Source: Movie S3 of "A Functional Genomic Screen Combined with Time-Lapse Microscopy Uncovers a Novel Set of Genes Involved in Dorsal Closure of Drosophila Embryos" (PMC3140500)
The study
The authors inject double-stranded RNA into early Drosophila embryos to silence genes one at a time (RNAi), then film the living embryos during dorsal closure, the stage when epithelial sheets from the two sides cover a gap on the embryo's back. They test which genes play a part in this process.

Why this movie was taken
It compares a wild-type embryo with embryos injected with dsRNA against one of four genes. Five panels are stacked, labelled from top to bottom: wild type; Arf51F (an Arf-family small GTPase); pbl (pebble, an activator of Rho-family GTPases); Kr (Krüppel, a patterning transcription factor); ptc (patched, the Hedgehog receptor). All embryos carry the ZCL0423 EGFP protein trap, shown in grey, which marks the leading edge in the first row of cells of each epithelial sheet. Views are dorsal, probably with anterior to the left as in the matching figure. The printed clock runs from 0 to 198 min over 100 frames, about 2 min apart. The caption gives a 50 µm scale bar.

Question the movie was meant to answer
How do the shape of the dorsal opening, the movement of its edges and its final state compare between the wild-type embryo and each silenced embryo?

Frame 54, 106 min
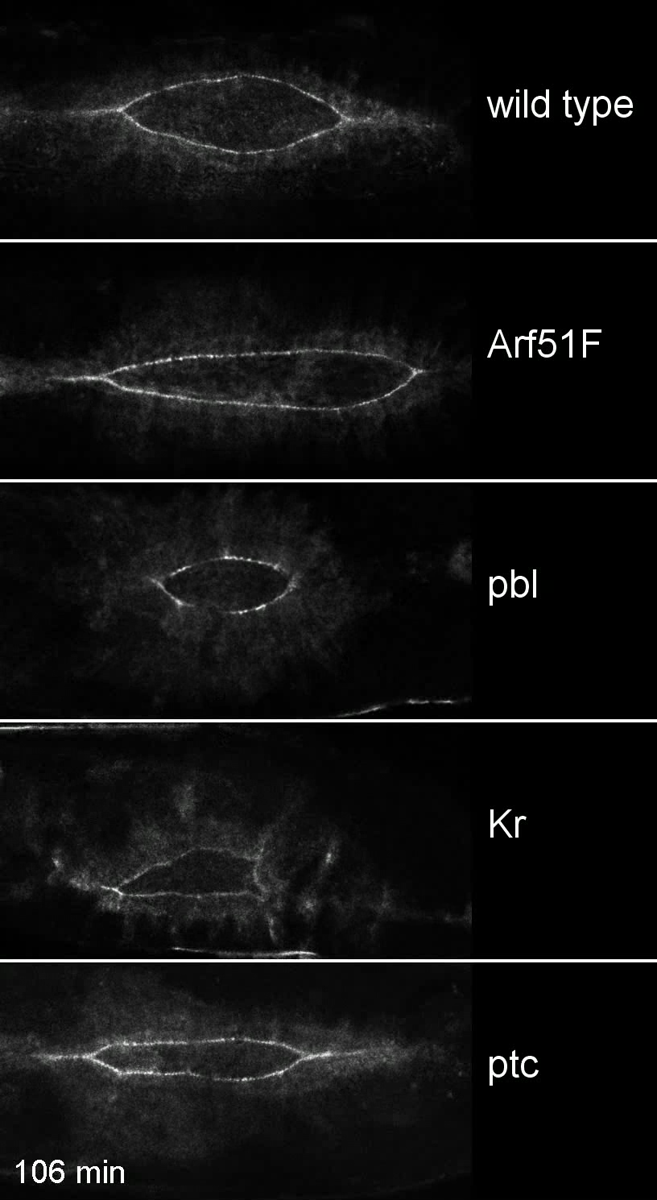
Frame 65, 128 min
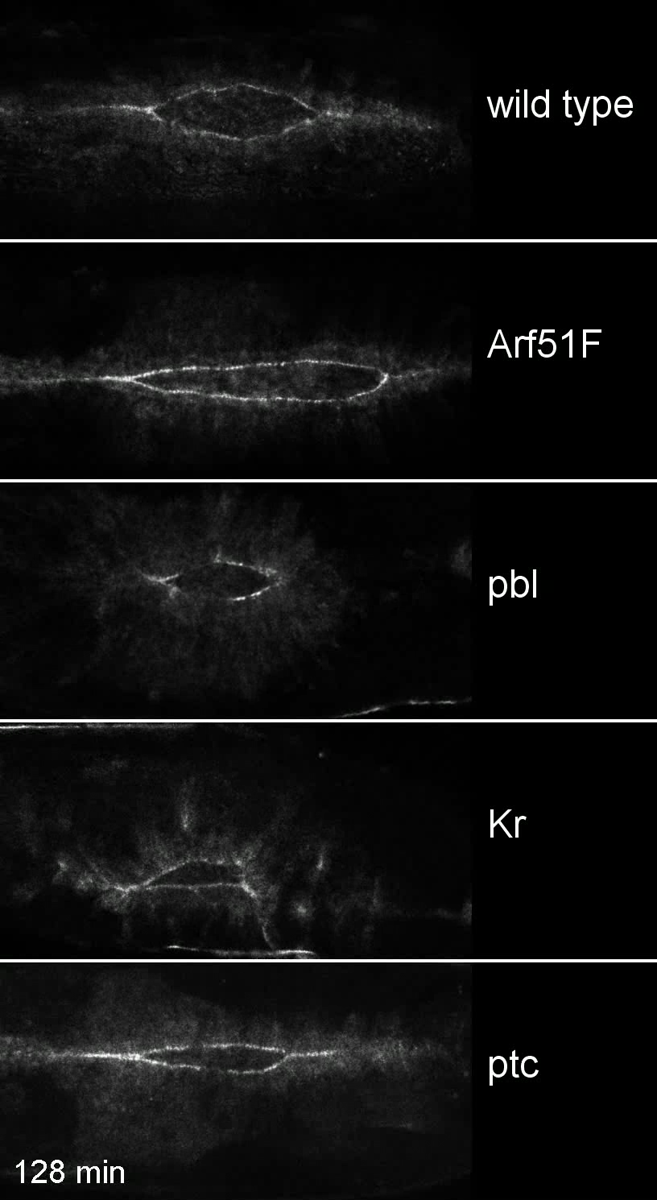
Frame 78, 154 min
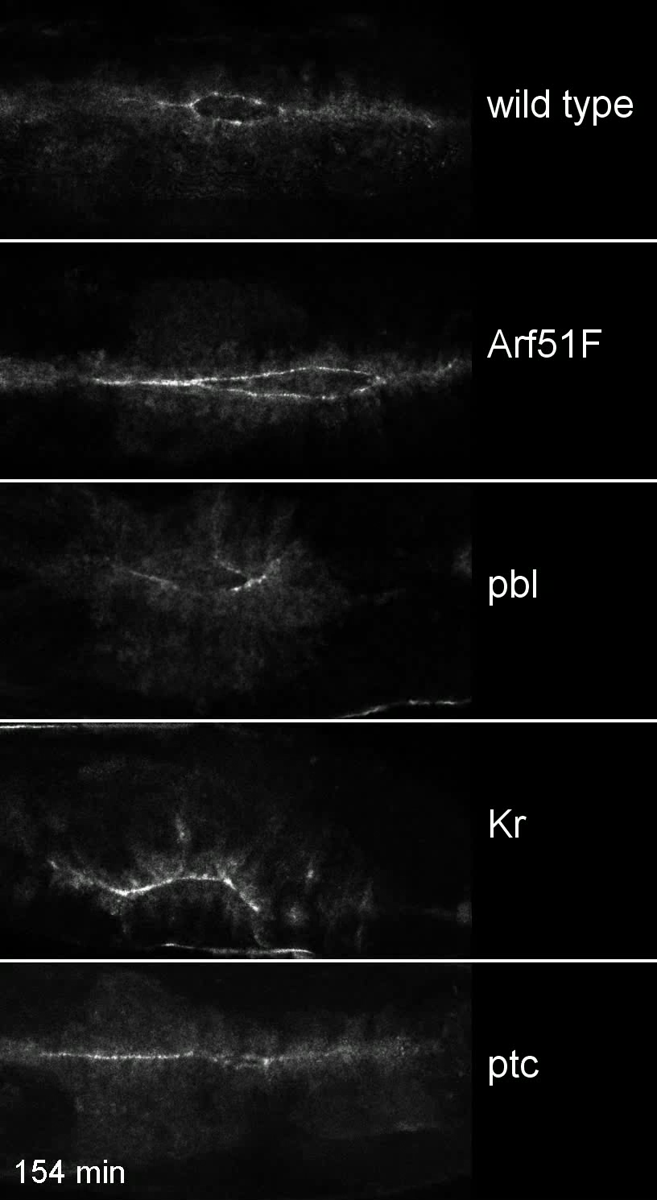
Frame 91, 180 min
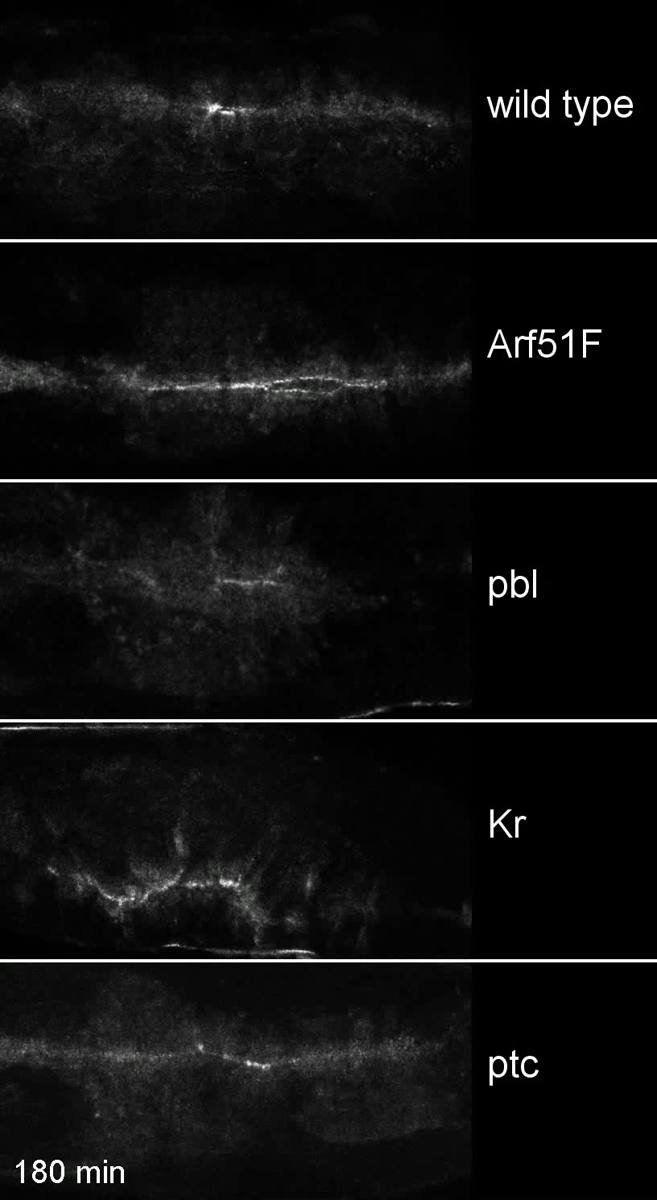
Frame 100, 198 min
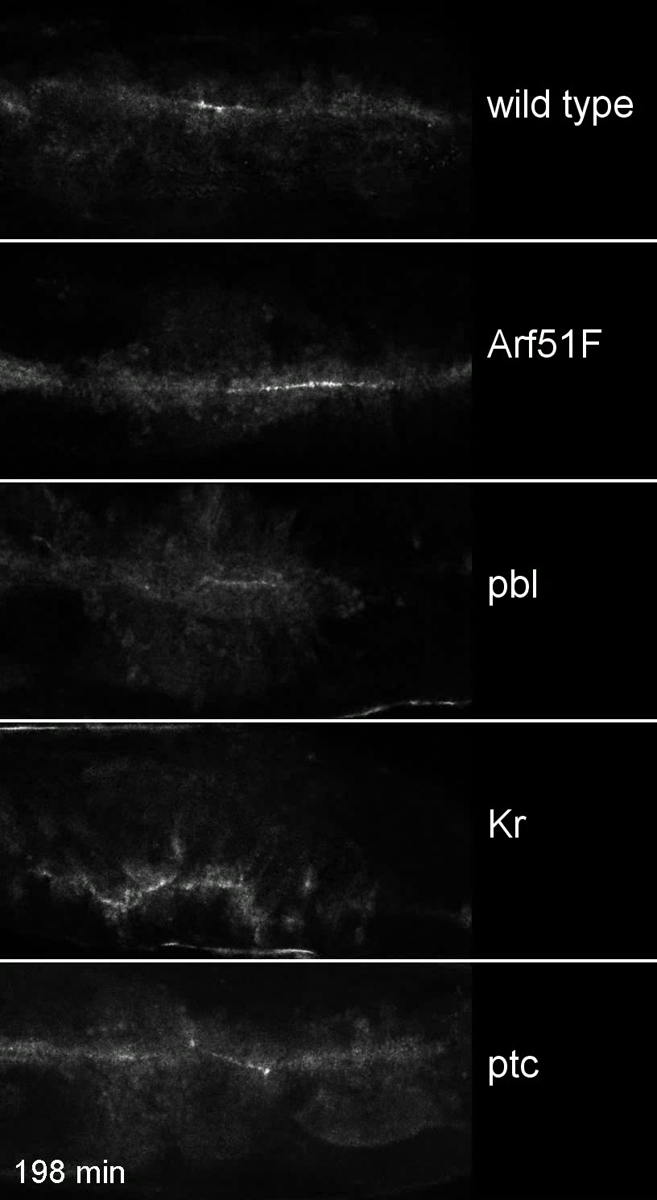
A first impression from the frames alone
The ptc seam keeps shearing after closure, and two marker foci stay at its ends. The frames show the last slit closing by about frame 80. The oblique stretch then gets longer and steeper up to frame 100. A bright spot persists at each end while the seam between and beyond them fades. A finished seam would be expected to stay put or straighten, as the wild-type and Arf51F seams do. Inference: the two foci are the remnants of the two canthi, which met out of register. Neighbouring epidermis may then pull them apart laterally, or segment borders on the two sides may try to re-match after contact. The foci could be points of persistent tension or incomplete fusion.

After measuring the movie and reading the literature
Mismatched back seam steepens after closing in one embryo
In one patched-silenced fly embryo, the mismatched stretch of the closed back seam grew steeper for over half an hour, with a bright spot at each end; the paper already marks both spots as misaligned but does not describe the growth, and its cause is untested.

The tests that would give a cause could not be run: there is one ptc embryo, one imaging plane, and no membrane, segment or tension marker. One available test came out against a general rule: the Kr embryo, also called misaligned in the paper, steepens briefly and then flattens (17.9, 24.6, 19.6 um at frames 76, 82 and 97). The pbl seam straightens by eye.

In dorsal closure the left and right epidermis meet along the back and zip together, segment to segment. Silencing patched disturbs segment pattern, and the source reports that the sheets then close misaligned. The finding concerns what happens to that misaligned stretch afterwards.

In 1 of 1 ptc embryo the slit disappears at about frame 80. From frame 83 to 100 the sideways offset between two bright ends grows from 7.3 to 15.6 um and the tilt from 11 to 21 degrees. The ends move in opposite directions, each into its own flank, in both halves of the interval. The seam on either side turns by only 0.3 degrees, so rotation and drift fail. The ends keep their brightness while the step between them fades to about half. The lengthening is less regular than first described: the spacing shrinks slightly until frame 90, then grows.

Wild type weakens part of the reading. In S2, 1 of 1 wild-type embryo keeps spots for about 40 minutes, although they fade, and its outer spots move apart at 0.29 um/min. Its outer pair stays level; its inner pair has a slight step growing at 0.025 +/- 0.012 um/min, about a tenth of the ptc rate. Persistence and lengthening are thus not special to ptc. The size of the steepening is, among the embryos here.

Only one of the two foci is a canthus. The left one forms while the slit is still open further right, as a spur into the upper flank. Edge marker gaps lie at different positions before sealing, which fits edges out of register, though this was judged by eye. Shear is weakly suggested (1.2-3.3 um, no error estimate). Pulling by flanks, groove sinking and depth change remain open.

Figure 3 puts arrows on these very spots as 'misaligned sites', with a flatter step in the earlier panel. Figures 2, 4 and 6 add nothing on ptc; Table 1 gives 61.5% penetrance for the phenotype. Midline mismatch is also known after JNK block (PMC2882433), and its correction during fusion is described (PMC6469929). What remains new is a time course in one embryo.

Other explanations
1. Both foci are canthi. Against: only 1 of 2 is. The right one is the posterior canthus; the left one forms at x about 192 in frames 74-76, as a spur into the upper flank, while the slit is open to its right. 0.1.
2. Rotation or in-plane drift. Against: flanking seam turns 0.3 deg. 0.03. Local sinking or a change of depth seen in projection: not excluded, 0.25.
3. Shear of the flanks along the seam. For: 3 of 3 block pairs have the expected sign (1.2-3.3 um). Against: no error estimate, and the steady motion is sideways, while spacing first shrinks. 0.2.
4. Segment borders re-matching after contact. Against: the step grows; no border marker. 0.1.
5. Incomplete fusion or tension points. Persistent spots are not specific: wild-type S2 spots last about 40 min after closing, though they fade, unlike ptc. Untested, 0.15.
6. Ordinary late remodelling of any seam. For: wild-type outer spots separate at 0.290 +/- 0.024 um/min and the inner pair has a slight step (0.025 +/- 0.012 um/min sideways, 1.5 to 2.2 um). Against: that is about a tenth of the ptc rate. Explains lengthening and persistence, not the size of steepening.

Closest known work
Nearest opened: PMC3140500, the source (text passages, Figs 2, 3, 4, 6, Table 1): same embryo and same two sites called misaligned. Left as new: only the time course after closure, in one embryo.
PMC2882433 (opened, passages): JNK block with ptc-gal4 lets 87% of embryos close, 92% of them with segment mismatching at the midline. Same kind of defect; different perturbation; no growing step in passages read.
PMC6469929 (opened, passages): mismatch corrected during fusion, junctions remodel and relax after fusion; occasional mismatches and tears with Baz RNAi. Same topic; no growing step in passages read.
PMC5344535 and PMC5339884 (opened by word search, no matches).
Millard & Martin 2008, cited by the above, not opened.

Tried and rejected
Rotation and drift; duplicate frames. First registration pass had a failed last step with false -9 px shifts, replaced by a check. Earlier statement that ptc and wild type lengthen at the same rate is withdrawn: ptc spacing shrinks, then grows. Earlier statement that wild-type spots simply stay bright is narrowed: the strongest fades from 219 (frame 98) to 116 (frame 118). Column-maximum ridge for Kr was corrupted and redone by path tracing. Path traces in wild type and Arf51F while their slits are open, and in pbl throughout, miss the seam and are not used. Literature searches gave no report of a growing step, in open-access titles and abstracts only.

